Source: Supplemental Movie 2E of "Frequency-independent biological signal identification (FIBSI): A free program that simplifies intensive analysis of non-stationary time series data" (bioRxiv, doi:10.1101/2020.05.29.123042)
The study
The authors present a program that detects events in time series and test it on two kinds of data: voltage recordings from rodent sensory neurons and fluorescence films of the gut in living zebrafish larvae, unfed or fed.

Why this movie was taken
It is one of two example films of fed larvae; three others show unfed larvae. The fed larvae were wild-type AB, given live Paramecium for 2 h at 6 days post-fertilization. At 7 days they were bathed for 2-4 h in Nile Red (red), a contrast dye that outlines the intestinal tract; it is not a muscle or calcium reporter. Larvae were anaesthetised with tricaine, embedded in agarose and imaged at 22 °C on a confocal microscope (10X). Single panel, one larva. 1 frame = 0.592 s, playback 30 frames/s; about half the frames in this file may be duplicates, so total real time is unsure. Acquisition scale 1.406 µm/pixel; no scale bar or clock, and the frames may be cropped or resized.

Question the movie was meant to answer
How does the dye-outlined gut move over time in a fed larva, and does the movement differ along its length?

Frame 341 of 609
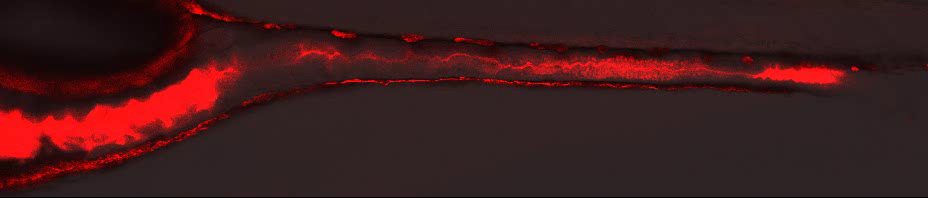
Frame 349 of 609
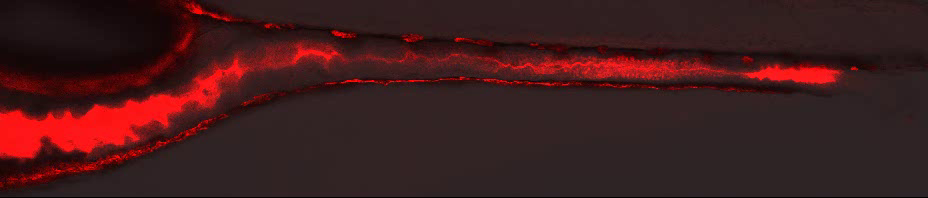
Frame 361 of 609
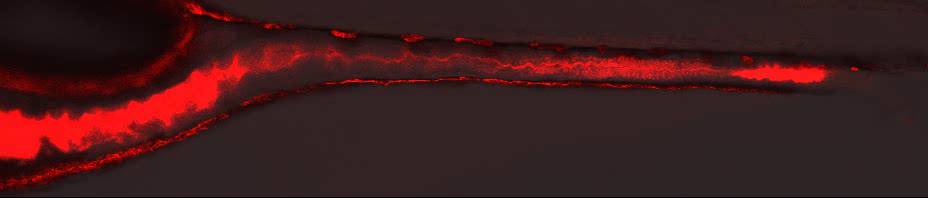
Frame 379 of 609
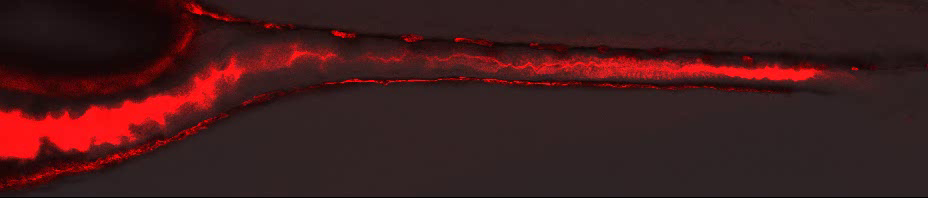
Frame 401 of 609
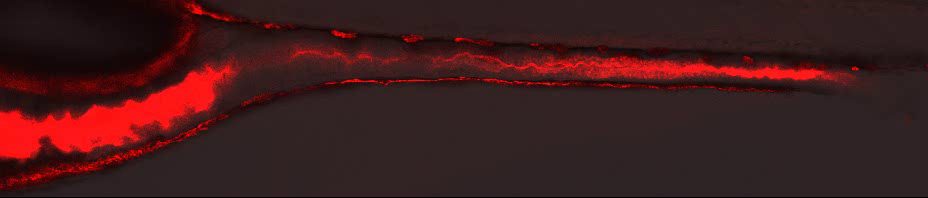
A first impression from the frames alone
The strongest bulb pinches fall while the plug is displaced headward, and weaken when the next tailward wave leaves the arm. Seen: before about frame 340 the beat mainly empties the clefts, while the bulb keeps a blunt, full front (frames 122, 229, 283). From about 348 to 436 the bulb itself is deeply pinched (348, 379, about 408, 435). The plug pulls away from the vent from about 331 and sits headward until about 390. A tailward wave leaves the arm near 443, and every later bulb narrowing is slight (about 469, 495, 525). Inference: hind-gut state and bulb contraction strength may be linked, through enteric reflexes, shared pressure in the contents, or a tailward wave that suppresses the headward one. A single episode could be coincidence, drift of the optical section, or slow fatigue.

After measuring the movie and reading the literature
Gut-bulb pinches wax and wane; plug link unproven
In one fed fish larva the headward squeezes of the front gut swell and fade, but equally deep squeezes also occur with the hind-gut plug at rest, so the film does not support a link to the displaced plug, and a dip after each tailward wave in this animal is not repeated in four other larvae.

What cannot be tested here comes first: the film has one plug retreat, one optical plane and no muscle signal, so cause is out of reach.

In a larval zebrafish gut, headward squeezes sweep the bulb while slower tailward waves leave for the vent, both from near the end of the bulb. The first reader proposed that in one fed larva the bulb squeezes are strongest while a hind-gut plug sits displaced headward, and weaken when the next tailward wave departs.

I measured the bright lumen's width along the straightened gut. The described events are there. Pinches at frames 351, 379, 409 and 437 are deep (11.6-17.5 px) and later ones shallow (about 3 px). The plug's vent edge retreats from 861 to 824 px between frames 321 and 385 and creeps back.

The contrast with earlier frames is wrong. Three of the seven deepest beats at that site (frames 71, 99, 125) occur with the plug at rest, and waves nearer the head grow from about frame 247, before the plug moves. Depth does not follow the vent edge better than shifted copies of its trace (p 0.07-0.82). Some numbers lean the reader's way: median depth is higher in frames 331-400 than in 150-331 in three bands, 4 of 5 correlations have the linked sign, and the vent edge is still headward at frames 409 and 437. These keep a link possible, at about 10%. Bulb depth swings widely in 3 of 4 other films without a comparable retreat, and the paper's S3D trace fades. I conclude that a displaced plug is not needed for strong beats; what drives the swings is untested.

The second half holds in this animal: 4 of 4 scorable launches are followed by a weaker bulb beat, against 9 of 18 for all successive pairs, with re-growth after three (permutation p 0.001, circular-shift p 0.026). But I found it after looking, marked launches by eye, and in the four other films only 14 of 27 launches show it, which is chance. A shared pacemaker, wall displacement or dye refilling are all untested.

The paper shows shared origin and both wave directions (Fig 4J-K) but compares frequency; in the passages and figures I saw no plug or launch relation appears. The nearest paper opened, PMC8821699, shows muscle calcium waves running both ways from a bolus and repeated strong events under blockage, not this interaction. A fair test needs launches scored blind, longer films and volumetric muscle calcium.

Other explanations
1. Tailward launch weakens the next headward beat. For: 4 of 4 launches here, p 0.001-0.026. Against: post hoc, launches marked by eye with beats in view; 14 of 27 in the other four films, chance level; in 2D p=0.26; no rebuilding after f443. About 10% as a general effect; perhaps 40% that something of the kind occurs in this animal.
2. Mechanical or readout version of 1: wall folds shift tailward and dye refills the arm after f137 and f283. Against: depth is also low after f443 when the arm stays empty. Not separated from 1.
3. Hind-gut state drives bulb strength by reflex or pressure. For: medians and signs listed above. Against: deep beats with plug at rest (3 of 7), early growth, no band below p=0.07, weak beats at f467-495 with the vent edge still at 846-851. About 10%; needs repeated retreats or imposed distension, neither available.
4. Bulb leaves the optical plane. Pinches travel headward and keep time, as wall contraction does, but one plane cannot exclude it for differences in depth. Under 10% for the main swings.
5. Monotonic fatigue. Against: strong, weak, strong, weak sequence. The final decline alone could be fatigue; 2D and 2C recover after such a decline.

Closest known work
Nearest: PMC8821699 (opened, passages), calcium imaging of larval zebrafish gut muscle. Same: strong events start at the oral side of a bolus and spread down and up; repeated strong events when the anus is blocked; stimulating neurons near the anus arrests the anus. Left as new: only beat-by-beat bulb depth with plug position and with tailward launches, in one larva.
PMC8874353 (opened, passages): chick embryo gut, bidirectional waves from common origins, hindgut coupled with cloaca; no hindgut-to-foregut coupling in the passages read.
PMC6568239 (opened, passages): wrasse intestine ex vivo, headward and tailward contractions of widely varying amplitude, CCK shifts direction; no beat-by-beat interaction in the passages read.
PMC11611181, PMC11602112: search openings only.
References 31 and 32 of the source (spatiotemporal maps, pacemaker) not opened; they may hold closer results.

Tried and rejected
Correlation of beat depth with vent edge in five bands: p 0.07-0.82 against circular shifts. With the head edge rho was -0.11 to -0.57, no null run. Drift as cause: too small. Green channel for wall motion: shows the same headward bands faintly, too noisy for amplitude. Arm band s=250-320 after f415: no dye left. Launch effect in the other four films: 14 of 27, not reproduced; unfed amplitudes use mean intensity, a cruder readout. Permutation treats successive beat ratios as exchangeable, which they are not strictly. A check's timing-shift test crashed and was rerun in a check. Not run: blind launch scoring, a null for the waxing itself.

